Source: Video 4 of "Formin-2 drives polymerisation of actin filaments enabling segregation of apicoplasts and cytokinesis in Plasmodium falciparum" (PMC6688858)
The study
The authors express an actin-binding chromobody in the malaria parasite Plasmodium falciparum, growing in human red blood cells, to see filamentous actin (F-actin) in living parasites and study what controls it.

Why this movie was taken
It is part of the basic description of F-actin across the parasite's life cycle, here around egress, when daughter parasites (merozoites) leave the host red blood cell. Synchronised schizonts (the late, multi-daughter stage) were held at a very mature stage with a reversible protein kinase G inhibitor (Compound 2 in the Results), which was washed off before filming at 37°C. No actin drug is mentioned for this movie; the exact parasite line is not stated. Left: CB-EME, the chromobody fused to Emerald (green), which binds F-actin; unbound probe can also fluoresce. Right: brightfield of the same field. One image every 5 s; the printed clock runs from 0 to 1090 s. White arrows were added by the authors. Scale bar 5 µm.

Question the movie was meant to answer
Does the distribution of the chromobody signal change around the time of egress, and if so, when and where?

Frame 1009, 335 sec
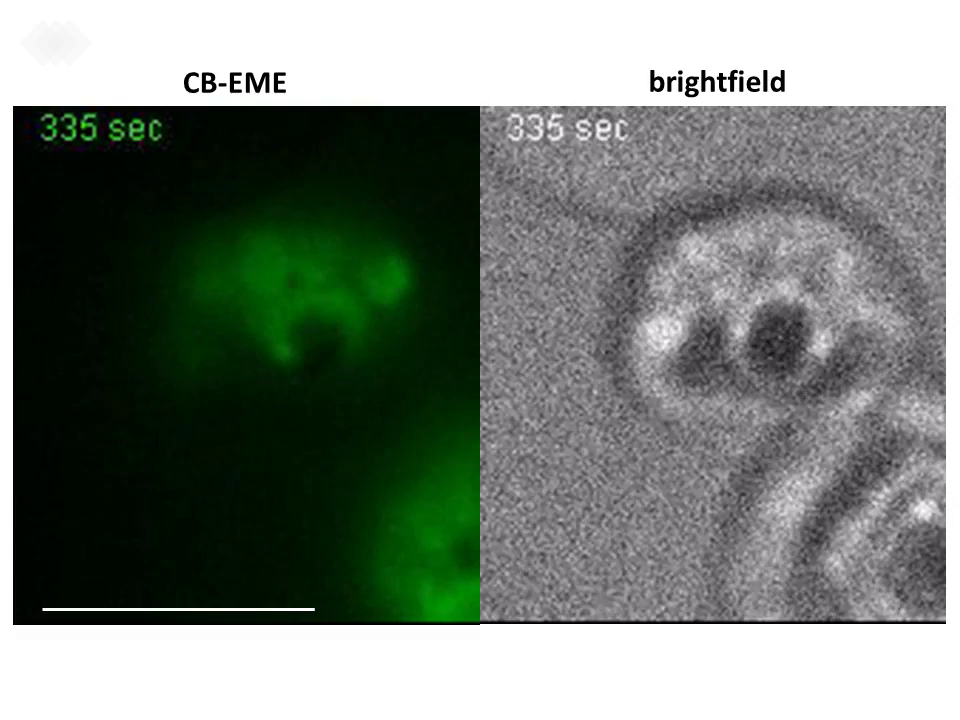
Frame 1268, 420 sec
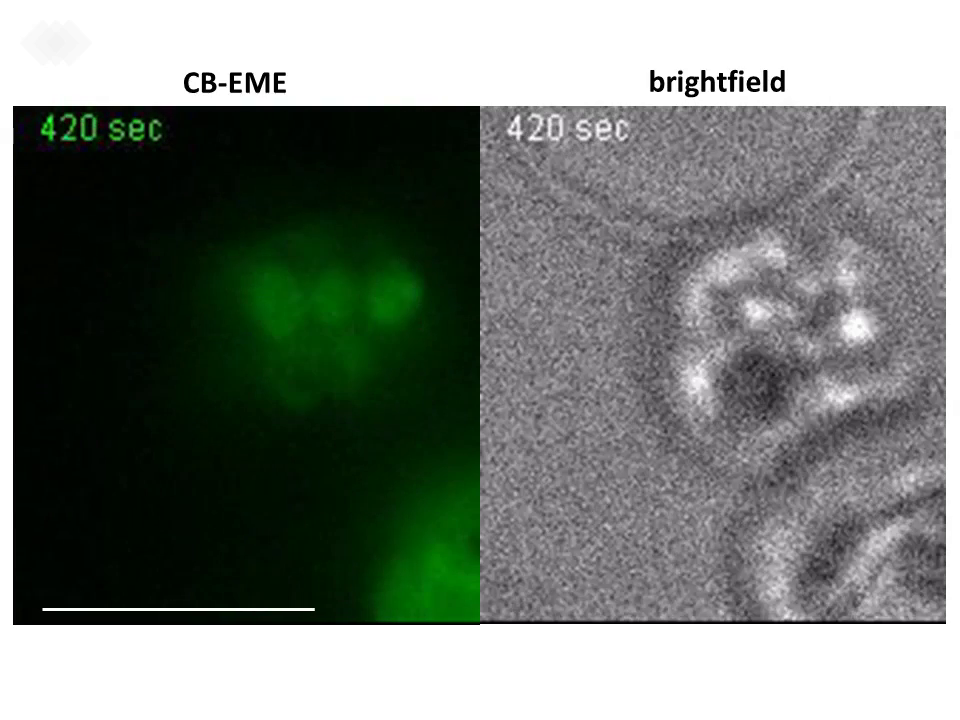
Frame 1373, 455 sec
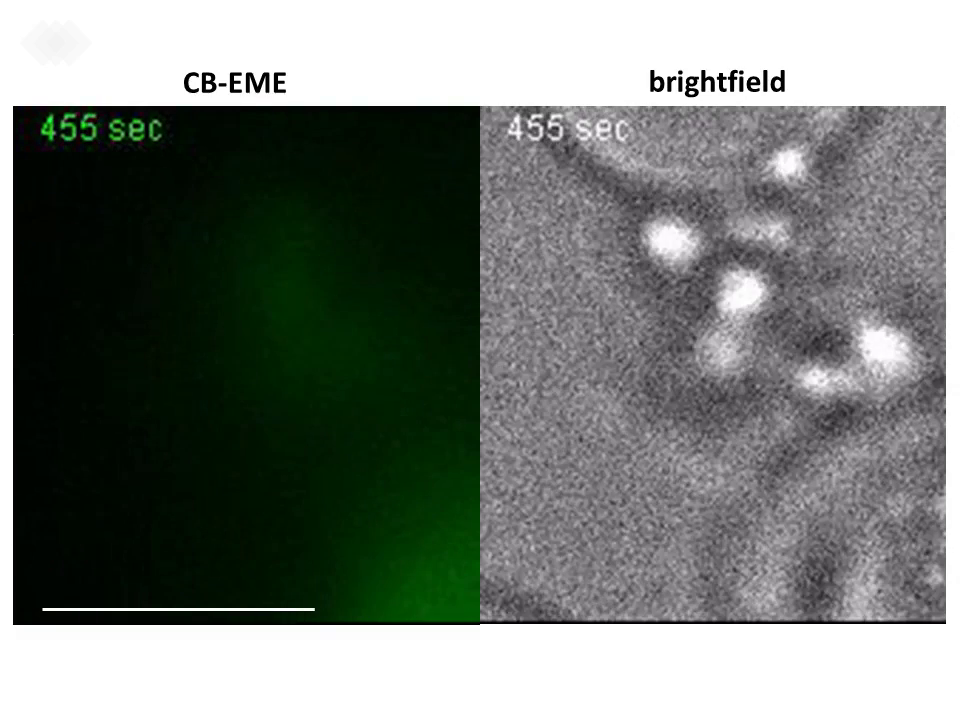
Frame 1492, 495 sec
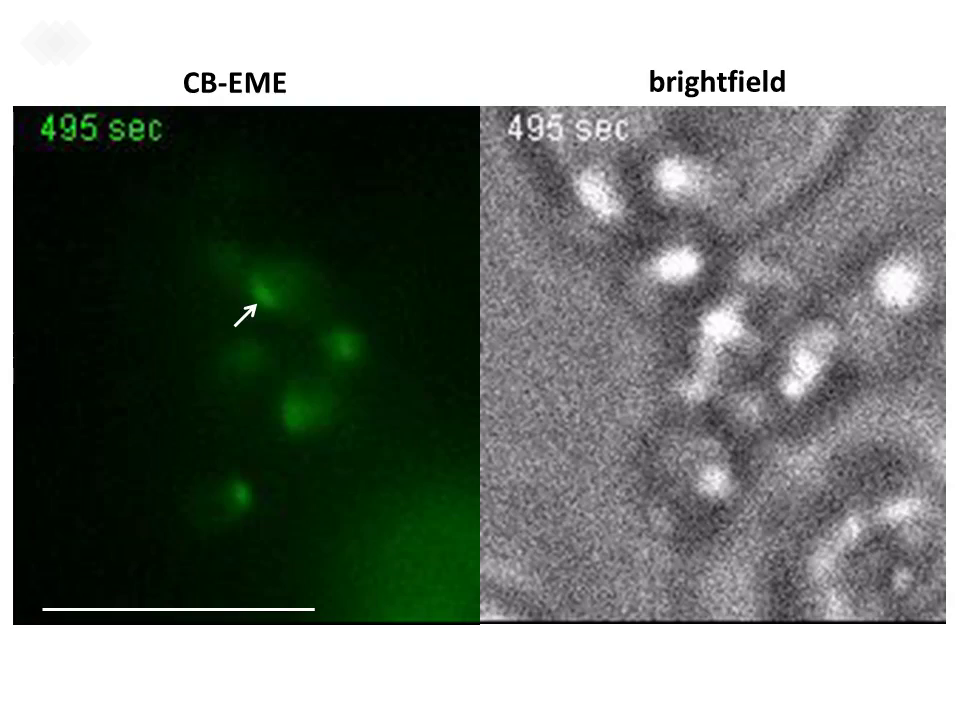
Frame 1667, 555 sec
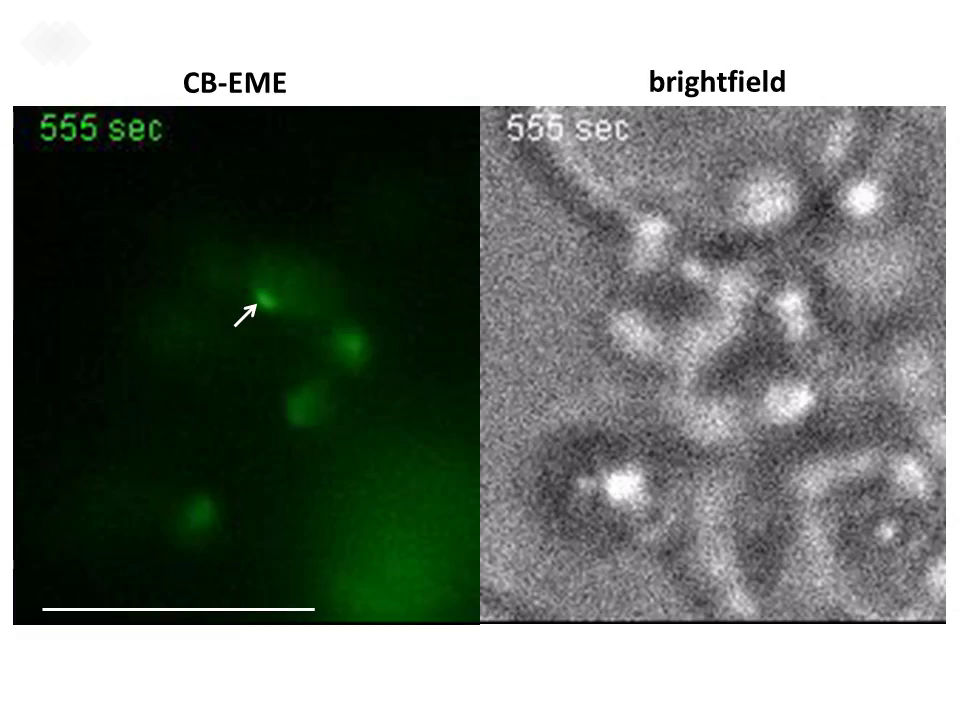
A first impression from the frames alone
Compact foci appear in two merozoites before the daughters scatter, apparently by narrowing of existing patches. Frames: at 420 s two neighbouring daughters on this side are broad rounded patches. At 435 s two compact spots lie with similar spacing and only about half a micrometre away, while the cluster is still together. They hold to 450 s and dispersal follows by 455 s. Inference: these are probably the same two cells condensing their signal in place, which would put assembly after the start of egress (410-420 s) but before dispersal. The trigger would then be internal signalling or the ionic change on membrane opening, not contact with a new red cell. A focus shift at 430-435 s weakens the timing.

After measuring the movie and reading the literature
Early actin spots coincide with a focus shift
In the one malaria-parasite release filmed, two actin-probe spots looked sharper just before the daughters scattered, but the focus shifted in the same 5 seconds and neither spot brightened, so the movie cannot show that actin gathered that early.

The test that would decide this, a z-stack or membrane marker during release, is missing. There is one egress event, two daughters and one focal plane.

When a mature malaria schizont opens, its daughters leave together and actin filaments then appear at one pole of many of them. The first reader proposed that in two daughters the actin probe condensed before scattering, implying an internal trigger.

The visible event is there in 2 of 2 daughters. Between 430 and 435 s two broad patches give way to compact spots within about 0.1 µm; fitted widths fall from 1.27 to 0.73 and from 1.66 to 1.01 µm. The spots fade by 450 s.

Condensation is not shown. Gathering a fixed amount of probe should brighten the centre; 0 of 2 centres brightened (101 to 90, 94 to 91) and nearby light fell by 32% and 20%. Focus moved in that step: a separate schizont that was not egressing lost edge sharpness (1.65 to 1.12, then 0.85), and total signal fell 12.8%, more than in any of 64 earlier steps compared. The red-cell rim and the ring round the food vacuole changed too.

Some measurements oppose a focus reading. The clear defocus step at 405-410 s widened the right patch and dimmed its centre by 26%. By a threshold measure, no earlier state of that daughter is as narrow, although Gaussian fits give about 0.7 µm at 380-390 s. Blur alone cannot narrow a patch, so small bright features lie in the new plane; when they formed is untested. I put focus and orientation at about 55%, different merozoites at 20%, true gathering at 20%.

After dispersal the one merozoite tracked sharpened, its centre rising from 75 to 111 with level light. This fits the authors' account, but depth could contribute.

The paper reports polar signal with egress, immediately after host-cell rupture, in 56 ± 9% of merozoites and none with cytochalasin D. Its figure shows this movie at 425 and then 535 s, skipping the disputed interval; Fig 9 gives no egress timing. Neither of two other movies sampled shows egress.

An early start would not be surprising: in Toxoplasma, actin accumulates at the basal pole shortly before egress under PKG and calcium control, and apical puncta in P. falciparum merozoites need formin 1. This movie neither establishes nor excludes it.

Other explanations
Exclusive shares, with 55% above.
1) F-actin truly gathers in these two cells at 430-435 s, before scattering: 20%. For: near-identical positions, smallest threshold widths so far, core held while the surround fell, and polar foci are the paper's end state. Against: 0 of 2 cores brighten, flux lost, coincident focus shift.
2) Different merozoites come into focus: 20%. For: brightfield shows daughters rearranging at 425-445 s. Against: both peaks within about 0.1 µm of the earlier ones.
3) Bleaching, display scaling, saturation or splicing: 5%. Against: a one-step change, core near 100 of 255, continuous clock.
Within the 55%, foci already present before egress are possible: a live chromobody study saw apical puncta in control merozoites, stage not stated in the passages read. Against: some bright pre-egress puncta lie by the food vacuole, near (284,342), where the paper places other F-actin, so they need not be apical.
Trigger (internal signal or ionic change rather than contact): untested, no reporter. Red-cell rupture is not fixed to one frame: rim visible at 415 s, faint at 425-430 s, not distinct from 435 s, so the spots may follow rupture, as the authors say.

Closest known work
Nearest: PMC6688858 (source, opened). Same cells; polar F-actin with or immediately after rupture. Left over: only whether it starts in the unprinted 425-535 s interval before scattering, which this movie does not settle.
PMC6372287 (opened in passages): Toxoplasma chromobody F-actin accumulates at the basal pole 'very shortly prior to egress', before movement and in non-motile parasites; blocked by a PKG inhibitor, bypassed by a calcium ionophore, abolished by BAPTA-AM. Same idea of pre-egress, contact-independent assembly; differs in species, pole and BIPPO stimulation.
PMC10439200 (opened in passages): P. falciparum chromobody puncta at the apical end of merozoites, lost without FRM1; no egress time course in the passages read.
PMC3289632 (opened in passages): antibody to filament actin, pellicle and apex of free zoites; fixed.
PMC13183284 (opened in passages): vacuole then red-cell rupture; no actin timing in the passages read.

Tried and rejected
Circle fit to the neighbouring red-cell rim as a focus gauge: centres jumped, so the numbers in a check were discarded and replaced by the edge gradient of a non-egressing schizont. That gauge stays low after 440 s (0.6-0.9), so focus had not returned to its earlier plane and the later sharpening may also involve depth. Global sharpness after 480 s is contaminated by the drawn arrow, as may be the other peaks near it. Gaussian and threshold widths disagree for the pre-egress right daughter (about 0.7 against 1.3 µm), so neither is decisive. The right-hand peak in a check can hop between cells (for example at 135-140 s), so width steps with moves over 20 px were left out of the 64. The 430-435 s step itself moved 23 px by that tracker and would fail the same rule. Linking the 450 s pair to later foci: ambiguous across the defocused 455 s state. 'Foci absent before 410 s' could not be upheld.

